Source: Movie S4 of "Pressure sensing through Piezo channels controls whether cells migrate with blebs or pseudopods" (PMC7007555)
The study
The authors use a "cell squasher", a plunger pressing on an agarose overlay, to apply defined uniaxial loads to Dictyostelium amoebae moving between glass and agarose, and test how mechanical force affects the way cells move. Overlay stiffness is also varied (0.5 to 2% agarose).

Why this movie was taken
It belongs to the basic description of cell movement at different loads and overlay stiffnesses. The cells are most likely aggregation-competent Ax2 (parental strain) placed in a cyclic AMP gradient and expressing ABD120-GFP, a reporter of F-actin (green). The exact load and agarose percentage are not printed and are unsure. Single panel, one cell. White asterisks were added by the authors; in the paper's figures such marks indicate blebs (rounded projections). The printed clock runs from 00:00:00 to 00:03:18, read as h:min:s, so frames are about 2 s apart. Scale bar 9 µm.

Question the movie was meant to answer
Under this mechanical condition, what kinds of projections does the cell make, where does it make them, and how do its shape and position change over time?

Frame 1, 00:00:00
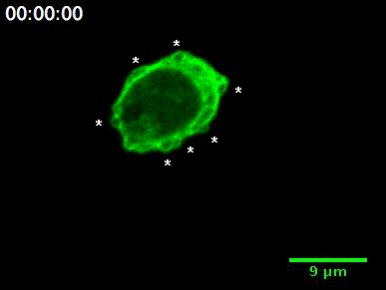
This Dictyostelium amoeba is confined between glass and an agarose overlay, where it must push out its edge against mechanical resistance. Its membrane is tethered to a thin F-actin cortex that myosin II contracts. From other work, such cells advance in two ways: pseudopods, driven by actin polymerising against the membrane, and blebs, where pressure tears membrane off the cortex and cytoplasm inflates it within about a second. A new cortex then assembles under the bare membrane while the old one lingers as an F-actin "scar" and dissolves (PMC5532237). Load and stiff agarose are expected to favour blebbing, and the movie tests which projections form, where, and whether they move the cell.

The cell, about 15 µm long and 11 µm wide, already appears to be blebbing around much of its circumference. ABD120-GFP, marking F-actin, outlines small rounded compartments about 1 µm across beside the seven asterisks, several closed on both sides by actin, as expected if a new cortex has formed outside a scar. One flank carries a broader F-actin band with nested arcs and holes, probably from successive blebs, though some rings could be endocytic vesicles. No single leading pseudopod dominates, so polarity looks weak; a still image cannot show whether the cell is moving.

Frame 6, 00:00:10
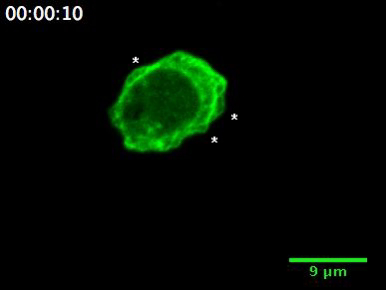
The cell makes a new bleb on the flank with the thick F-actin band, and here the full sequence can be followed. By about 6 s a dim bulge has appeared outside a still-bright actin arc. By 10 s ABD120-GFP traces a thin rim around it, while the arc persists inside. This fits membrane detaching and inflating with cytoplasm, then building a new cortex over roughly 4 s, with the arc left as the scar. It supports the earlier reading that the nested arcs on this flank come from successive blebs. A fainter bulge, unmarked by the authors, also emerges at the opposite end by 8–10 s and may be another young bleb.

Meanwhile older blebs are being absorbed: compartments along the lower edge lose their hollow outlines and one site fills with F-actin, probably as scars are dismantled and cortex is remodelled. The cell body has not moved measurably, so pressure is being released on opposing sides without net advance.

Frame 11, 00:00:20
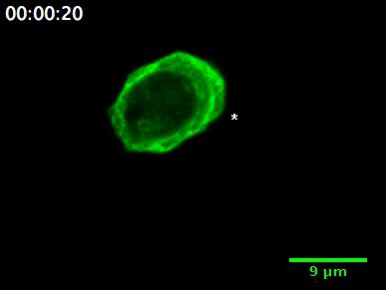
The cell pauses for most of this interval and keeps the blebs it has made. From 10 to 18 s its outline and ABD120-GFP pattern stay almost unchanged, so the cortex is probably holding against internal pressure. At the asterisked site on the thick-band flank, the old F-actin arc still lies beneath the new rim at 20 s, so this scar has lasted about 14 s since the bleb appeared. Scar removal is therefore much slower here than bleb inflation.

At 20 s a faint haze of ABD120-GFP, roughly 0.4 µm deep, stands outside still-bright cortex on the shoulder just beyond the thick band, where the edge was sharp at 18 s. It could be the start of a new bleb, since its neighbours along the edge show no such haze.

In the same 2 s, F-actin signal drops across the whole cell, the bleb on the opposite flank loses its double outline and the lower margin looks smoother. Such simultaneous changes point to a focus shift rather than scar loss, and leave the haze provisional. Small actin-rimmed compartments remain at the far end. The cell has not advanced, and no pseudopod has formed.

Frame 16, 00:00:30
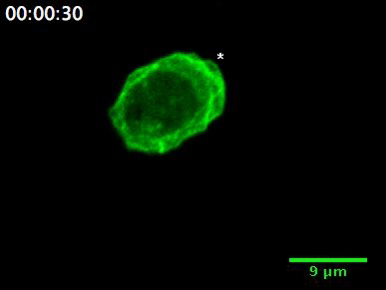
The cell breaks its pause with another small bleb, on the shoulder just beyond the thick F-actin band. The faint haze seen there at 20 s persists through a blurred view at 22–24 s; by 26 s it is a definite dim bulge, about 0.5 µm deep, outside bright cortex. By 28–30 s a thin ABD120-GFP rim bounds it while the older arc stays bright beneath. Membrane thus moves before F-actin gathers at the edge, which fits pressure-driven detachment followed by cortex rebuilding, rather than a pseudopod, where F-actin would lead. Because focus was lost just as the bulge formed, its inflation could have been sudden or spread over several seconds.

The earlier bleb on this flank still has its inner arc, now about 24 s after it appeared, so stabilised blebs can keep their scars for a long time. As focus recovers, the lower margin's notches and the opposite bleb's double outline are visible again, so those scars were not lost. A persistent F-actin focus on the lower margin sharpens into a short bar, its role unclear. The cell body still stays put.

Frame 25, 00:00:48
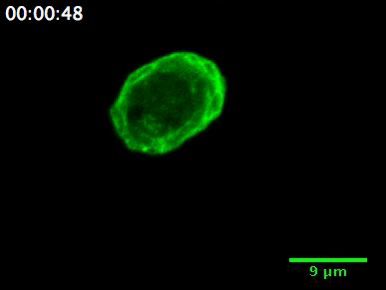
The cell enters a longer quiet phase: no new bleb clearly inflates in these 18 s, and the cortex is rebuilt over existing ones. On the shoulder, the newest bleb's thin ABD120-GFP rim thickens until it resembles the neighbouring cortex, and the notch beside it fills out, giving a rounder contour by 40–48 s. The older arc still lies beneath, enclosing a small dim compartment more than 20 s after inflation. This bleb has therefore been stabilised rather than retracted, again with slow scar removal.

The thick-band flank keeps its closed compartments, while the diffuse F-actin inward of the shoulder thins, perhaps through disassembly or a slight focus change. On the lower margin, the short F-actin bar breaks into separate foci from about 36 s, so it was a transient assembly; whether it was adhesive or endocytic remains unclear.

With no pseudopod and almost no displacement, the rebuilt cortex is probably containing the pressure, but not driving movement.

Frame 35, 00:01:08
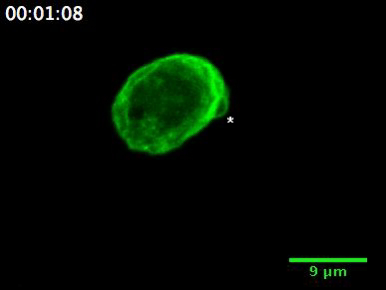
The cell ends its quiet phase with a new bleb on the flank carrying the thick F-actin band. The cortex there is intact at 58 s; a faint bulge stands outside it at 60 s and grows to about 1 µm from scar to edge by 62 s. ABD120-GFP builds up along its edge, giving a visible rim by 64–66 s, while the former cortex stays bright beneath as the scar. Membrane therefore moved before F-actin accumulated, again fitting pressure-driven detachment.

This bleb starts on top of an older one: the closed compartment there narrows into a solid bright band by about 58–62 s, probably as its scar and rim draw together or the gap fills with F-actin. A rebuilt cortex can evidently fail again, so stacked blebs can push this flank outward in small steps.

An internal F-actin ring, clear from about 50 s, becomes lost among puncta by 68 s. F-actin signal rises throughout the cell interior over the same seconds, so the optical section may be sliding toward the cell surface, and the ring need not have broken up. It could be an actin-coated vesicle or a ventral structure. The opposite end only rounds slightly, so the edge advances locally without clear movement of the cell body.

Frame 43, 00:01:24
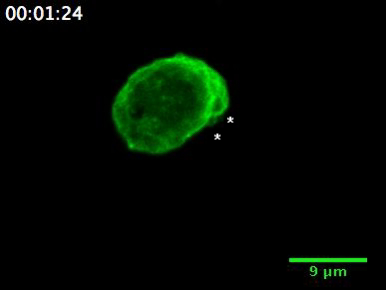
The cell stabilises its latest bleb, then releases pressure through a second one right beside it. From 68 to about 74–78 s the ABD120-GFP rim of the first bleb thickens until it closes a small ring with the scar, so a new cortex now bounds it and it does not retract. By 80 s a faint bulge stands outside the cortex at this bleb's base; it enlarges and the authors mark it at 84 s. It still carries little F-actin, which fits membrane detaching before cortex assembles. Failure next to a reinforced bleb suggests that the junction between new and old cortex is a weak point, though tearing of neighbouring membrane attachments or the flat-to-hollow outline where a bleb meets the old edge could also explain it.

The scar band looks like a dimmer mesh by 84 s, but F-actin signal falls throughout the cell in one step at 78 s, so a focus shift is likelier than cortex disassembly. A ring of F-actin beneath the vacuole-like dark area is faintly resolved from 80 s, in nearly the same place as the earlier ring. A tiny unmarked knob appears at about 76–78 s on the upper margin and persists; it could be a small bleb or an actin-driven protrusion. The cell body remains in place.

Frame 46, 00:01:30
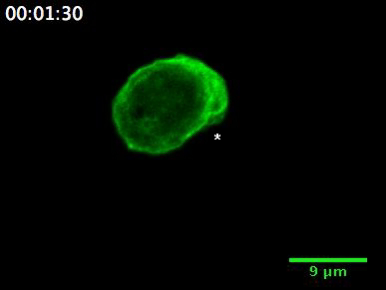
The cell enlarges its newest bleb and begins to give it a cortex. From 84 to 88 s the bulge fills out from a faint nub into a rounded pocket, spreading along the lower wall of the neighbouring ring-shaped bleb. That wall, built as new cortex about 20 s earlier, now lies inside the outline and acts as part of this bleb's scar. Detachment therefore seems to have spread across the junction between old and new cortex, supporting the idea that this region is weak. Growth over several seconds is far slower than the sub-second expansion reported for Dictyostelium blebs (PMC5532237), perhaps because the agarose resists it or the membrane peels away gradually.

Inside the pocket, ABD120-GFP is diffuse at first; by 90 s a faint rim is gathering at its edge, still much weaker than the scar. Membrane has again moved ahead of F-actin.

Next to a dark area that excludes ABD120-GFP, probably a vacuole, the F-actin ring about 1 µm wide becomes clearer from 86 s. It lies close to the ring seen at 50–60 s, so it is probably one lasting structure that comes in and out of view, such as an actin-coated vesicle or a ventral ring. The cell body stays in place.

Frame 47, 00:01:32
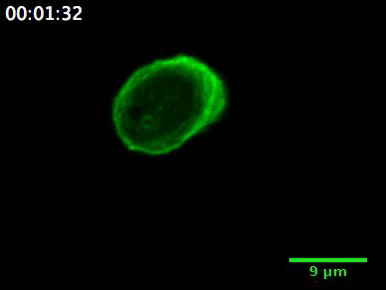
The cell probably keeps its two adjoining blebs and starts no new one. What changes is mainly the level at which we see them. Within 2 s the hollow of the older bleb and the wall between the pair stop being resolved, and a single wedge of diffuse ABD120-GFP, just over 1 µm deep, lies outside a continuous bright arc. Merging blebs and dissolving scar could produce this, but the cortical band and interior change all around the cell at once, and scars here have lasted more than 20 s, so a small focus shift is more likely. The newest bleb's corner also looks flatter, but retraction cannot be separated from that shift.

The arc, probably the inner scar, remains strong, so old cortex still separates the bleb region from the cell body. Beside the vacuole, the faint F-actin ring sharpens into a closed circle, making it a more convincing discrete structure, though still either endocytic or ventral. The cell body has not advanced.

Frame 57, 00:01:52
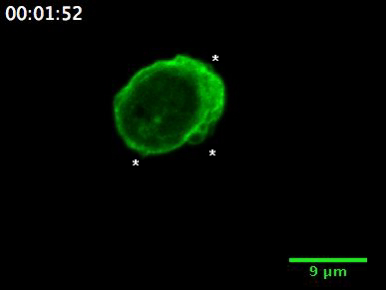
The cell returns to active blebbing, and failure travels along its edge. By 94–96 s a small bulge stands beside the earlier pair, at the lower end of the thick-band flank, and ABD120-GFP soon closes it into a ring under 1 µm wide. At 108 s a larger bleb, nearly 2 µm wide and 0.8 µm deep, inflates within one 2 s interval next to that ring, with only a faint rim that is distinct by 112 s. At 112 s another dim bulge opens on the ring's other side. Each bleb starts beside one that is acquiring cortex, so these borders may be weak, perhaps because membrane tears sideways from its anchors. These sites were also hollows in the outline, and earlier work links concave edges to blebbing because membrane tension there pulls outward (PMC5532237); the notch between blebs could be enough.

Smaller bulges also appear on the lower margin by 106 s and the upper shoulder by 112 s, so pressure is still released at scattered sites.

On the flank, nested arcs loosen into a broad F-actin mesh, probably as old scars disassemble. The pair's hollow was resolved again at 96 s, supporting the focus-shift reading at 92 s. Beside the vacuole, the F-actin ring fades while a separate focus brightens. The body still does not advance.

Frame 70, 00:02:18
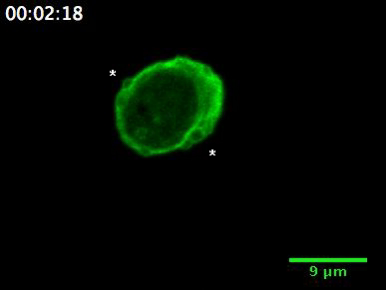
The cell keeps failing beside rebuilt cortex while opening a separate site on the opposite flank. At the lower end of the thick-band flank, the large bleb's faint rim strengthens until ABD120-GFP encloses it as a ring, so it is stabilised rather than retracted. At 124–126 s a smaller bleb opens next to it toward the lower margin, in the notch where the large bleb meets the old edge. Concave outline and fresh neighbouring cortex coincide here, so either could have favoured detachment.

On the opposite flank, the cortex is intact at 122 s and a dim bulge stands outside it at 124 s, gaining a clear rim by 138 s. The edge there was nearly flat and had no fresh bleb alongside, so neither a deep hollow nor a rebuilt border is required.

The upper-shoulder bleb also acquires a small closed rim by 124 s, then blends into the cortex. The F-actin focus near the vacuole brightens to 124 s and drops sharply by 128 s, but the whole cell's signal drops too and the nearby ring is resolved again. The focus remains faintly visible at 138 s, so a shift of focus probably explains much of its dimming. Scattered blebs still produce no net advance.

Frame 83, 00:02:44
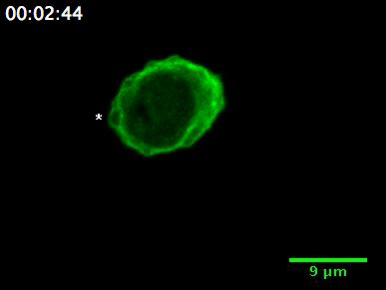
The cell now releases most of its pressure through the upper margin and the flank opposite the thick F-actin band. Two small bulges rise on the upper margin at 140–142 s and then blend into bright cortex. Near the vacuole, a barely labelled bulge lies outside intact cortex at 146 s. By 148 s it is a rounded bleb about 1 µm deep and 2 µm wide; a thin ABD120-GFP rim appears by 150–152 s and strengthens by 164 s while the scar persists. Membrane again leads F-actin, but here on a convex edge with no fresh bleb immediately alongside, so neither weak borders nor hollows are the only starting points.

On the thick-band flank, a small unmarked bulge appears by 144–146 s and leaves a blunt corner. The ring-shaped blebs below it flatten between about 152 and 164 s into a long compartment, probably as dividing walls disassemble and rims contract.

At the same time the margin between the upper apex and the thick-band shoulder draws inward by about 0.3–0.4 µm without losing its bright cortex. The cell's area stays near 120 µm², so slow contraction there may balance the outward blebs elsewhere. The body shifts by only about 0.3 µm.

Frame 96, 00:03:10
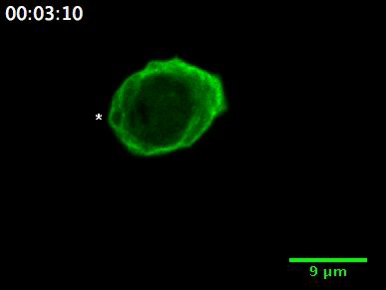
The cell mostly consolidates the blebs it has, with small new failures, while one margin slowly pulls in. The bleb near the vacuole keeps its closed ABD120-GFP ring and inner scar throughout, about 44 s after it inflated, so it has been stabilised. The notches beside it fill in, and by 176–190 s that flank has a smoother contour, with a shallow compartment running between its outer rim and older inner arcs. Small low bulges, or rebuilt cortex drawing taut between neighbouring blebs, could both do this.

The margin between the upper apex and the thick-band shoulder retracts another 0.3 µm or so and becomes nearly straight, with F-actin still continuous along it. Myosin-driven contraction is a likely cause, though it is not labelled here.

At the blunt corner of the thick-band flank, a faint bulge stands outside bright cortex by about 178–182 s and becomes a pointed, diffusely labelled projection by 190 s. A small bleb fits its weak early F-actin, but its shape and slow growth leave an actin-driven protrusion possible. The lower margin also rounds out from about 180 s, with dim signal outside the bright cortex, probably another shallow bleb.

The long compartment on the thick-band flank persists, its walls slowly loosening. Outward and inward steps nearly cancel, so the body does not advance.

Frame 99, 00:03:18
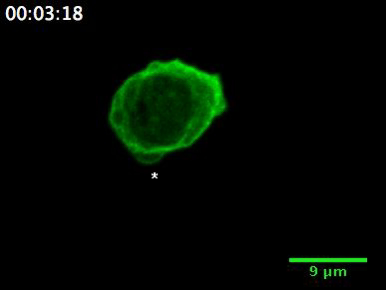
The cell ends the movie with its clearest bleb, on the lower margin. The cortex there is intact at 192 s; by 194 s membrane has bulged about 0.6 µm outside it, and by 198 s the bleb is about 3 µm wide and 1 µm deep. ABD120-GFP is faint inside at first, then marks a thin rim, while the old cortex stays bright as the scar. Detachment within one frame interval, followed by widening ahead of cortex assembly, again fits a pressure-driven bleb. The bleb opens where the margin had already rounded out, so that shallow bulge may have weakened the site.

The bleb near the vacuole keeps its ring, now about 50 s old. The pointed projection on the thick-band flank becomes blunter, which slightly favours a bleb.

Throughout the movie the cell has made mainly blebs, scattered around its edge, and no clear pseudopod. The margin between the upper apex and the thick-band shoulder has meanwhile retracted by about 1 µm, so the cell has reshaped by both blebbing and slow contraction at nearly constant area. Without one dominant side, these steps barely move the body.

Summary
This confined Dictyostelium cell contains its internal pressure with an F-actin cortex attached to the membrane. Where attachment fails, membrane bulges first, ABD120-GFP then marks a new rim, and old cortex remains as a scar. At 00:00 compartments that look like blebs already surround much of the edge. New blebs appear at about 00:06 on the thick-band flank and 00:20–00:26 on its shoulder, followed by a quiet phase to about 00:58. Blebbing then resumes on that flank (01:00, 01:20) and spreads to neighbouring sites at 01:34–02:06. From about 02:04 the opposite flank also blebs, then the upper margin and the area near the vacuole (02:20–02:28). The clearest bleb opens on the lower margin at 03:14. Most blebs gain cortex and are kept, not visibly retracted. Meanwhile the margin between the upper apex and the thick-band shoulder slowly retracts by about 1 µm, mostly after 01:00, and the area stays near 120 µm². Myosin-driven pressure probably powers the blebs, but neither myosin nor pressure was measured. The body barely moves.

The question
Partly answered. The cell makes mainly rounded blebs, about 1–3 µm wide, and no clear pseudopod. The best evidence is 01:00–01:08, 01:48–01:52, 02:26–02:32 and 03:12–03:18, where a weakly labelled bulge lies outside bright old cortex. The pointed projection at 03:10 remains ambiguous. Blebs recur on the thick-band flank but also form around most of the edge. The outline is notched at 00:00, smoothest at about 00:44–01:16 and irregular again at 03:18. The cell also rounds slightly, from about 14.5 by 10.6 µm to 14 by 11 µm, while its centre ends only about 0.7 µm from where it began. With load, agarose stiffness and gradient direction unknown, and no control cell in the movie, it cannot show that mechanics caused this behaviour or whether blebs point up-gradient.

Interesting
1. New blebs often start beside recently rebuilt cortex (01:20–01:30, 01:34–02:06). Borders between old and new cortex may be weak, or membrane may tear sideways from its anchors. But several of these sites (01:48, 01:52, 02:06) were also notches, and concave edges are known to favour Dictyostelium blebs (PMC5532237), so geometry alone could explain the clustering. Confidence in the pattern is moderate, and in the cause low, because the bleb at 02:26 had neither a fresh neighbour nor a hollow. Mapping many bleb sites against both curvature and cortex age, with membrane and linker (such as talin) markers, would separate these.

2. Some scars outlast inflation by more than 20 s, and one bleb's inner arc by about 50 s. Slow disassembly might mechanically support the edge. Persistence is fairly certain, but its function is a guess and focus shifts (such as 00:20, 01:18 and 01:32) complicate timing. Photobleaching scars, and comparing lifetimes in coronin or Aip1 mutants across loads, would help.

3. One flank keeps a broad F-actin band throughout, and the margin next to it retracts while other edges bleb outward. The band could be accumulated scars, or a contractile side of a weakly polarised cell. Confidence is low. Imaging myosin II and a Ras-activity reporter together, in 3D with a known gradient direction, would distinguish these.

